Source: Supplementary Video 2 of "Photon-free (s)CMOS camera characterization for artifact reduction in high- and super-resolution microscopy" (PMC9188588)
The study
Pixels of CMOS cameras differ in offset, gain, noise and dark current (thermally generated signal that grows with exposure time). The authors measure these properties for each pixel from dark frames at several exposure times, and supply the resulting camera maps to existing image correction algorithms.

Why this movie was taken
It is the diffraction-limited, live-cell test. Living U373 cells stably expressing AP-2 tagged with eGFP (grey, brighter where there is more signal) were filmed by shallow TIRF with 488 nm excitation, at room temperature in growth medium, on an uncooled, industry-grade CMOS camera. The three panels are the same recording: left, unprocessed camera data; centre, processed with NCS; right, processed with ACsN. NCS was given offset, gain and noise maps; ACsN was given offset and gain maps. Exposure was 1000 ms per frame; the frame interval and total duration are not stated, and no clock is printed. The file repeats frames (1750 frames). Scale bar 5 µm; camera pixel 98 nm in the sample.

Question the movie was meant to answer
How do the unprocessed and the two processed versions of the same time-lapse compare, in single pixels, background and AP-2 signal?

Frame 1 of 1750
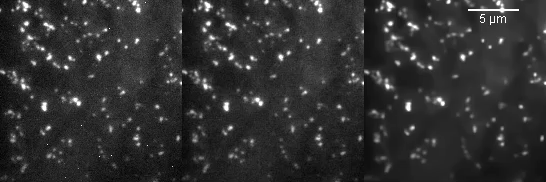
At the adherent membrane of a U373 cell (human glioblastoma-derived), the AP-2 adaptor complex is gathered into many separate clusters, most of them probably clathrin-coated pits and patches. In other work, AP-2 arrives from the cytosol, binds PI(4,5)P2 and cargo receptors, and recruits clathrin. Productive pits typically mature over tens of seconds to a couple of minutes, then pinch off and uncoat, returning AP-2 for reuse; others abort early. Shallow TIRF restricts excitation to the basal cortex, so each AP-2-eGFP spot reports adaptor local to that membrane, and the diffuse haze is probably unclustered adaptor.

The sites now differ widely in AP-2 content, from faint spots to intense ones, as expected if pits are unsynchronised. Most are diffraction-limited; the larger or elongated signals could be flat clathrin plaques or neighbouring pits that cannot be resolved. Some sites line up in short rows and others cluster, leaving sparse membrane between them.

The recording asks whether camera correction preserves these AP-2 signals. Isolated single-pixel points in the unprocessed panel are missing from both processed versions, so they are sensor defects, not nascent pits. The main clusters agree across all three; ACsN's smooth background makes its faintest spots less certain. One frame cannot show turnover.

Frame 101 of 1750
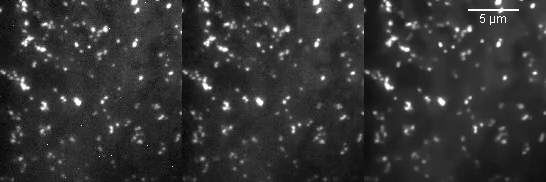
The adaptor sites are turning over independently: some patches of membrane lose AP-2 while others a micrometre or two away gain it. Along the upper-left arc, the inner half fades to a faint remnant within about 30 exposures, while the outer half gains adaptor. A strong pair also loads in the upper centre. Above the fading inner end, a new spot arises, first faint and elongated, then compact and strong, and it persists. Because losses and gains occur side by side, bleaching or defocus alone cannot explain them. The fading sites probably released AP-2 as pits pinched off and uncoated, or aborted; without clathrin or dynamin markers, these look alike.

Larger assemblies remodel in place. One compact patch becomes a ragged crescent, while a neighbouring close pair becomes one intense, elongated signal. This fits plaques or pit clusters exchanging adaptor piecemeal, and they outlast many single spots. The interval spans at least 33 distinct exposures, hence at least 33 s. These changes agree in all three versions, whereas the unprocessed panel's pixel defects stay fixed.

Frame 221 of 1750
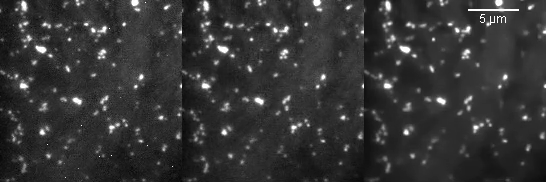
Adaptor turnover continues, now most clearly at neighbouring sites within one locality. In the upper right, an intense AP-2 site with a small companion gives way to a row of three weaker spots, which then fade until the row is gone. Several pits sharing an unresolved hotspot, each losing its adaptor in turn, could explain this, although a single assembly fragmenting would look similar. A group at the far right also fades over several exposures. Meanwhile, just below a persistent site between them, a new spot appears and keeps strengthening, probably a pit recruiting adaptor.

Larger assemblies follow different courses. On the upper-left arc, a close pair fuses into one broad, intense site whose signal rises by about half and then holds, as expected of a plaque or a hotspot recruiting more coats, while the ragged crescent separates into lobes and dims. In the upper centre, a weak group sharpens into several distinct spots. The interval covers at least 40 distinct exposures, so at least 40 s, and both processed versions preserve these main changes.

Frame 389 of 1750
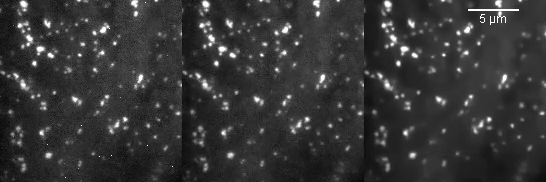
Large AP-2 assemblies now shed adaptor gradually while small sites beside them load it, so the endocytic machinery is being redistributed locally. The merged upper-left site, strong until now, shrinks to a weaker, compact core. The spot at its lower end brightens mid-interval and stays strong, and a faint site just below that one becomes compact and intense. The elongated site at mid-field resolves into two lobes, then dims, and a tight group of four spots to the upper right dwindles to about two. Piecemeal loss fits individual pits leaving a shared hotspot or plaque, but partial disassembly without internalisation would look the same.

Other assemblies reorganise: the compact site at the left becomes a diagonal chain, and the lower-right group fills into a nearly continuous line, then separates again. Recruitment at neighbouring sites probably drives this, though short lateral movement is possible. The interval spans at least 56 distinct exposures, so at least 56 s. Both processed versions keep these changes, while pixel defects in the unprocessed panel stay fixed.

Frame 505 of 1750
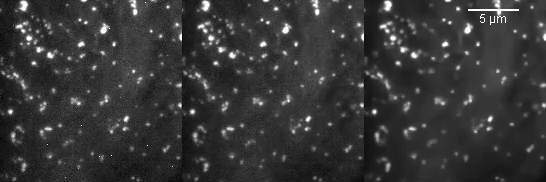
Individual AP-2 sites now complete large parts of their load-and-release cycles out of phase. An isolated strong site near the lower left loses adaptor over about 35 exposures until only a faint remnant is left, while a faint site at the left edge of the field loads into one of the brightest compact spots. The interval covers at least 38 distinct exposures, so at least 38 s. The loss fits pits leaving one after another or a coat coming apart, and an abort is not excluded; in other work the uncoating of one pit takes only 6–10 s [PMC2731173]. Opposite trends this close together again argue against bleaching or focus drift as the main cause.

Larger assemblies mostly lose adaptor. The intense elongated site right of centre holds its signal at first, then falls within about 20 exposures to a weak pair, as if most of its coat left in a few steps. A compact upper-left site breaks into faint spots, and the left diagonal chain thins. The lower-left group opens into a broken ring over 1 µm across, far too large for a single pit; probably several pits or plaque fragments share a border. All three versions agree.

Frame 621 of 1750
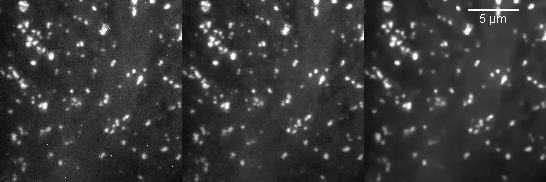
AP-2 is recruited strongly in the right half of the field, where a weak pair of sites fuses into one intense elongated assembly within about 20 exposures and then holds. This is the pair left when the elongated site there lost most of its signal, so the patch has reloaded; that favours a lasting hotspot over a single-use pit. A faint site nearer the right edge brightens within about eight exposures and later elongates into two lobes, while a short row of spots builds below it.

At the left edge, the compact site that had loaded earlier declines unevenly to a weak spot, slower than the abrupt loss expected if one pit pinched off and uncoated; several pits or gradual coat disassembly could explain this. A few micrometres to its right, a small lobed group becomes intense. The broken ring below breaks into lobes and loses its outline, supporting separate coats sharing a border. The interval covers at least 38 distinct exposures, so at least 38 s; the main changes agree in all versions.

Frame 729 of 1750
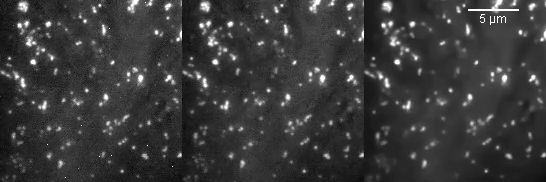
AP-2 assemblies are releasing adaptor on quite different schedules, even within a few micrometres. The intense site at the lower end of the upper-left cluster holds its signal for roughly the first third of the interval, then declines over the rest to a weaker remnant, while a compact site about 2 µm away stays bright. Such local loss fits pits leaving or a coat coming apart, and bleaching would not spare the neighbour. Nearby, a faint pair loads into one compact, intense spot, and a new spot appears above the left diagonal chain and strengthens.

Toward the right edge, a pair of sites loads in formerly sparse membrane while an elongated site below nearly disappears. The row of three spots beneath it becomes a compact group, probably through selective loss and recruitment, although short movement is possible. The reloaded assembly right of centre stays intense but becomes rounder, supporting a lasting hotspot. The interval covers at least 36 distinct exposures, so at least 36 s; both processed versions retain these main changes.

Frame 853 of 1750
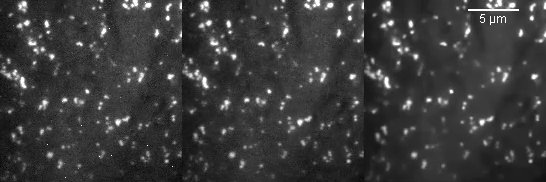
Assemblies that had held AP-2 for long now begin to release it, while nearby sites load. The reloaded assembly right of centre keeps its signal for about half the interval, then loses about a fifth of it and stretches into two joined lobes. Partial loss like this suggests that some of several coats have left a shared hotspot while the rest stay. The compact upper-left site, which stayed bright when its neighbour faded, also loses adaptor in the second half. It elongates and leaves two weak spots, suggesting it held more than one coat; piecemeal disassembly would look similar.

Recruitment continues within a few micrometres. The outer end of the upper-left arc condenses from an elongated patch into an intense spot, and one member of the loose row below mid-field becomes dominant. The lower end of the left diagonal chain stays intense throughout, as a plaque or dense pit group might. The interval covers at least 41 distinct exposures, so at least 41 s; both processed versions retain the main gains and losses.

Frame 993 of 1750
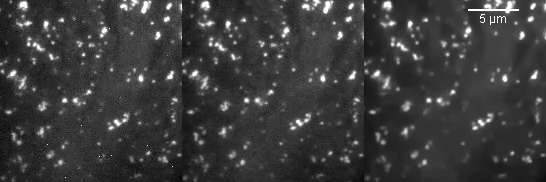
Within single assemblies, AP-2 is now shifting from one end to the other. The lower end of the left diagonal chain, intense until now, breaks up gradually into a dimmer, ragged streak, while small spots at the upper end consolidate into one intense, elongated site. Gradual dimming without complete loss suggests a plaque or dense pit group shedding coats piecemeal. The loading end probably recruits fresh adaptor, although short-range movement is not excluded.

Right of centre, the two-lobed hotspot loses its upper lobe over the first quarter of the interval, then regains signal as one compact spot in the same place while the small spots around it thin out. A fragmented upper-left site likewise weakens into faint spots, then refills as a short chain. In the upper centre, a compact spot strengthens, then fades and splits as several small spots emerge around it, perhaps new pits. Below mid-field, the row's dominant member gives way to several similarly strong spots spanning about 2 µm. The interval covers at least 46 distinct exposures, so at least 46 s; both processed versions retain these main changes.

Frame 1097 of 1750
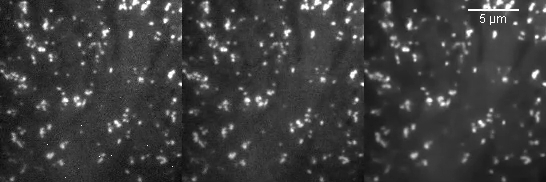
AP-2 now disperses along the left diagonal chain. Its upper end, intense after the last loading phase, loses much of its adaptor within about ten exposures and persists as weak lobes, while the lower streak breaks into separate pieces. The quick loss suggests that several coats loaded at that end left or came apart together; the movie does not distinguish internalisation from abort. The hotspot right of centre also dims late in the interval.

The upper-left arc behaves differently: a site near its middle condenses into one intense spot and holds, while the inner spot splits into two lobes. At the outer end, a group strengthens for over half the interval, then dims.

In the upper right, a faint spot loads steadily while an elongated site about 3 µm away dwindles to a weak pair, so the change is local. Below mid-field, a neighbouring group builds into a lobed crescent, probably several adjoining pits, while the row spanning about 2 µm dims. The interval covers at least 34 distinct exposures, so at least 34 s; both processed versions retain the main changes.

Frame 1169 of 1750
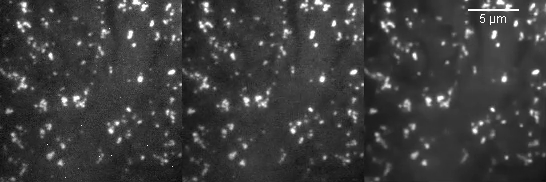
AP-2 is being exchanged lobe by lobe within assemblies. Right of centre, a modest site loads steadily over roughly the first two thirds of the interval into one of the strongest spots and holds. It lies within about 0.2 µm of the patch that loaded and drained earlier, so this is probably another round at that hotspot. Near the right edge, a two-lobed site gradually loses its lower lobe while the upper stays intense, as expected if separate coats sit side by side. In the upper right, a spot emerges below a persistent site within a few exposures and remains, probably a newly assembling pit.

The upper-left arc reverses its pattern: the strong middle site dims into weak fragments, the inner pair merges into one intense spot, and the outer group strengthens late. In the left diagonal chain, the scattered lower pieces gather into a branched cluster while the upper end thins; recruitment between coats could explain this, as could short movement. The interval covers at least 24 distinct exposures, so at least 24 s; both processed versions retain the main changes.

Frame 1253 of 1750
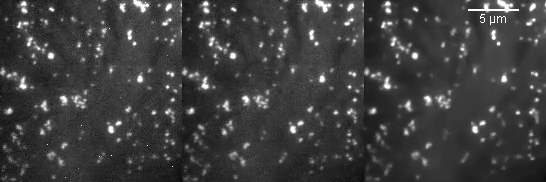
Large AP-2 assemblies are coming apart into smaller units, as expected if they contain several coats that lose adaptor separately. Near the right edge, an intense elongated site first becomes lobed, then a crescent, and finally two weaker spots about 0.4 µm apart. The lobed crescent just below mid-field opens and breaks into a cluster of small, weaker spots. This stepwise unmasking favours pits or plaque fragments leaving one by one, although coat disassembly without internalisation would look the same. Some of the smaller spots could instead be new pits filling the vacated membrane.

Other coats concentrate adaptor at the same time. The inner site of the upper-left arc rounds into one intense spot early and holds, and the branched cluster in the left diagonal chain gains a compact, bright core at its lower end. In the lower right, one site strengthens while several neighbours dim. The interval covers at least 28 distinct exposures, so at least 28 s; both processed versions retain the main changes, but ACsN blurs the smallest fragments together more.

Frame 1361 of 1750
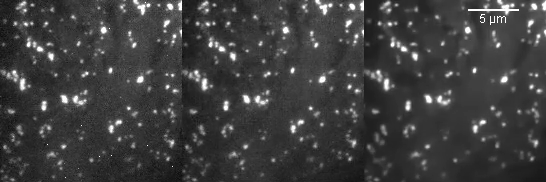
AP-2 is now concentrating again in assemblies that had just fragmented, so their dispersal was not the end of those hotspots. The many small spots left by the crescent below mid-field thin out late in the interval, leaving a few strong lobes in a tighter crescent. Selective loss and reloading of separate coats could explain this, although merging over short distances remains possible. In the upper-left arc, a string of weak beads similarly condenses into one intense site by about mid-interval and holds, while the bright inner site becomes notched and then elongated, revealing more than one coat.

In the upper centre, a lobed, modest site brightens within about five exposures and keeps gaining. Its neighbours 1–2 µm below lose adaptor, so the change is local rather than a shift in focus. In the upper right, an intense site fades in the first half, while at lower left a lobed group opens into a small ring, probably adjoining coats around a cleared centre. The interval covers at least 36 distinct exposures, so at least 36 s; both processed versions retain the main changes.

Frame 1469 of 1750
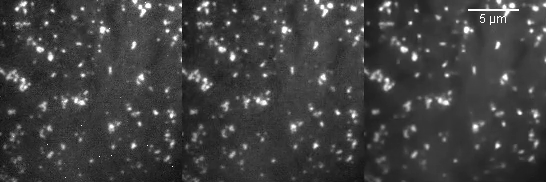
Several large AP-2 assemblies now break into clusters of small coats, at different times. The intense site just left of the crescent below mid-field holds through roughly the first 40% of the interval, then splits within about nine exposures into several lobes that weaken further. The neighbouring two-lobed site begins to fragment later. Many lobes persist in place after the split, so these assemblies probably contain several coats, or a plaque breaking up, rather than one oversized pit.

In the left diagonal chain, the solid lower core gradually becomes a lobed cluster with dark gaps, and the upper part opens into a mesh. Loss of adaptor from its centre and recruitment at its margins could both contribute.

The crescent stays intense and becomes more compact, while the outer end of the upper-left arc dims and its two inner sites persist. In the upper right a spot loads into an elongated site, and separate spots strengthen at lower right, so recruitment continues. The interval covers at least 36 distinct exposures, so at least 36 s; both processed versions retain the main changes, but ACsN smooths the finest gaps.

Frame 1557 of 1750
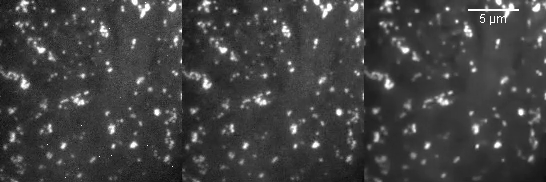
AP-2 is accumulating in a few compact sites while neighbouring assemblies thin out. Toward the right edge, one site loads steadily through most of the interval into a large, round, intense spot. Continuous recruitment without release suits a growing coat or several pits filling together, though display saturation may exaggerate its size. A site below and left of it also strengthens. The lobed group beside it disperses into weak fragments, and a pair on its other side nearly fades, so redistribution remains local.

Right of centre, a two-lobed site shrinks gradually to a weaker streak. Near mid-field, a new spot appears late above a persistent one and stays, probably a nascent pit.

In the left diagonal chain, the upper mesh thins to a curved strand while the fragmented lower end regains an intense core, supporting reloading of a lasting plaque or hotspot. In the upper-left arc, the lowest site breaks into weak lobes. The interval covers at least 29 distinct exposures, so at least 29 s; both processed versions retain the main changes.

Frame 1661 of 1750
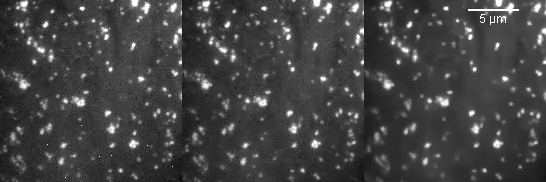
The assembly that had loaded into a large, round spot toward the right edge now gives up its AP-2. It becomes irregular and dims within about 12 exposures, breaks into a short chain by about 17, and ends as weak, scattered spots. This favours the earlier alternative of several pits or a plaque filling together over one growing coat. The intense site below and left of it holds longer, then opens into a lobed cluster, probably of adjoining coats. Neither sequence separates internalisation from coat disassembly.

AP-2 loads elsewhere: a weak spot between this site and the mid-field crescent becomes compact and strong, as do isolated spots above and below the upper-left arc. At the far upper right, a small group fills into a continuous line, while the streak right of centre condenses into one spot. The left diagonal chain keeps losing its upper strand, and its core dims late.

The interval covers at least 34 distinct exposures, so at least 34 s; both processed versions retain the main changes.

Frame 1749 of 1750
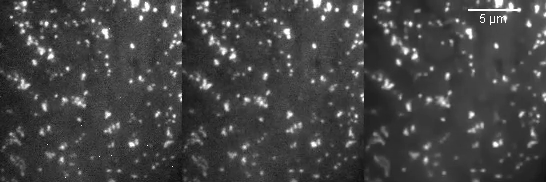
AP-2 turnover is still active at the end of the recording, with large assemblies opening into separate coats while depleted sites refill. At the far upper right, the continuous line breaks into a chain of spots within about eight exposures and stays divided, which supports adjoining pits over one extended coat. The core of the left diagonal chain holds for about half the interval, then opens into a branched shape, probably by piecemeal adaptor loss.

Toward the lower right, the lobed cluster passes through a crescent to a compact pair, and the neighbouring site becomes a short diagonal row; selective loss with some recruitment could explain both. About 3 µm left of the crescent below mid-field, a hazy site gradually regains a compact, strong signal, probably by reloading. Two neighbouring upper-centre sites strengthen and join, while an isolated spot about 3 µm to their right gains early and then fades.

The interval covers at least 29 distinct exposures, so at least 29 s. Both processed versions retain these main changes; the unprocessed panel's pixel defects remain fixed.

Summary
AP-2 links cargo receptors and PI(4,5)P2 to clathrin. In other U373 cells carrying GFP-tagged AP-2, pits lasted about 56 s and plaques about 219 s [PMC2731173]. Here AP-2-eGFP sites at the basal membrane load and lose adaptor out of phase. At least 584 distinct 1 s exposures imply at least 9.7 min; all times are minimums.

Early on (frames 1–389, to about 129 s), spots fade and appear within micrometres of each other, while larger assemblies remodel in place, probably as plaques or groups of unresolved pits. An assembly right of centre loads, largely empties by frame 505 (168 s) and reloads by 621 (207 s). It partly drains by 889 (296 s), recovers, dips near 1100 (367 s) and loads again by 1169 (389 s), always within about 0.2 µm. Later, assemblies repeatedly fragment and condense, and AP-2 still forms many bright sites at frame 1749. Spot number does not fall (about 110 to 120), so bleaching does not dominate. The diffuse background rises by about 40% in all versions, for unknown reasons. AP-2 alone cannot separate internalisation from abort or coat disassembly.

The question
The movie answers this partly: the comparison is clear, but fidelity is not proven. Unprocessed frames carry the same isolated bright pixels throughout while AP-2 sites change around them. Both processed versions almost completely remove them, so they are sensor defects.

In dark regions, fine background grain falls about twofold with NCS and fivefold with ACsN. ACsN gives the smoothest, sometimes patchy background (frame 1) and softens the finest gaps and fragments (frames 1253 and 1469); its pixel-width setting (108 nm, not the true 98 nm) was chosen because the true value lost resolution. At 22 followed sites, AP-2 gains and losses agree closely in all versions (correlations about 0.98 or higher). The brightest cores reach the display maximum, so their plateaus may hide change. Without a ground truth or uncorrected-algorithm controls, the movie cannot show whether faint spots are faithful or how much the camera maps contribute.

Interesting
1. Membrane patches are kept or reused. After 300–450 exposures, about 25% of spots lie within 0.25 µm of an earlier spot, against 7% after small random shifts; drift is below 0.1 µm. Lasting hotspots or plaques are likely (fairly high confidence), and both occur on the adherent surface of U373 cells [PMC2731173]. Clathrin, dynamin and auxilin co-imaging would separate repeated pits from one long-lived plaque.

2. Some assemblies form rings and crescents, including a broken ring over 1 µm across (frame 505) and a small ring (frame 1361). They could be adjoining coats around a cleared or excluded centre, or the edges of plaques. I am fairly sure these are not single pits, but unsure of their architecture. Super-resolution or correlative electron microscopy would distinguish these.

3. Sites follow arcs and chains beside sparse membrane, notably the left diagonal chain throughout. Adhesions or actin might organise recruitment (low confidence); elsewhere, flat clathrin lattices coincide with integrin-based reticular adhesions [PMC10225744]. Uneven membrane contact could also contribute. Co-imaging integrin αvβ5, paxillin, actin and a membrane dye, then perturbing adhesion, would test this.

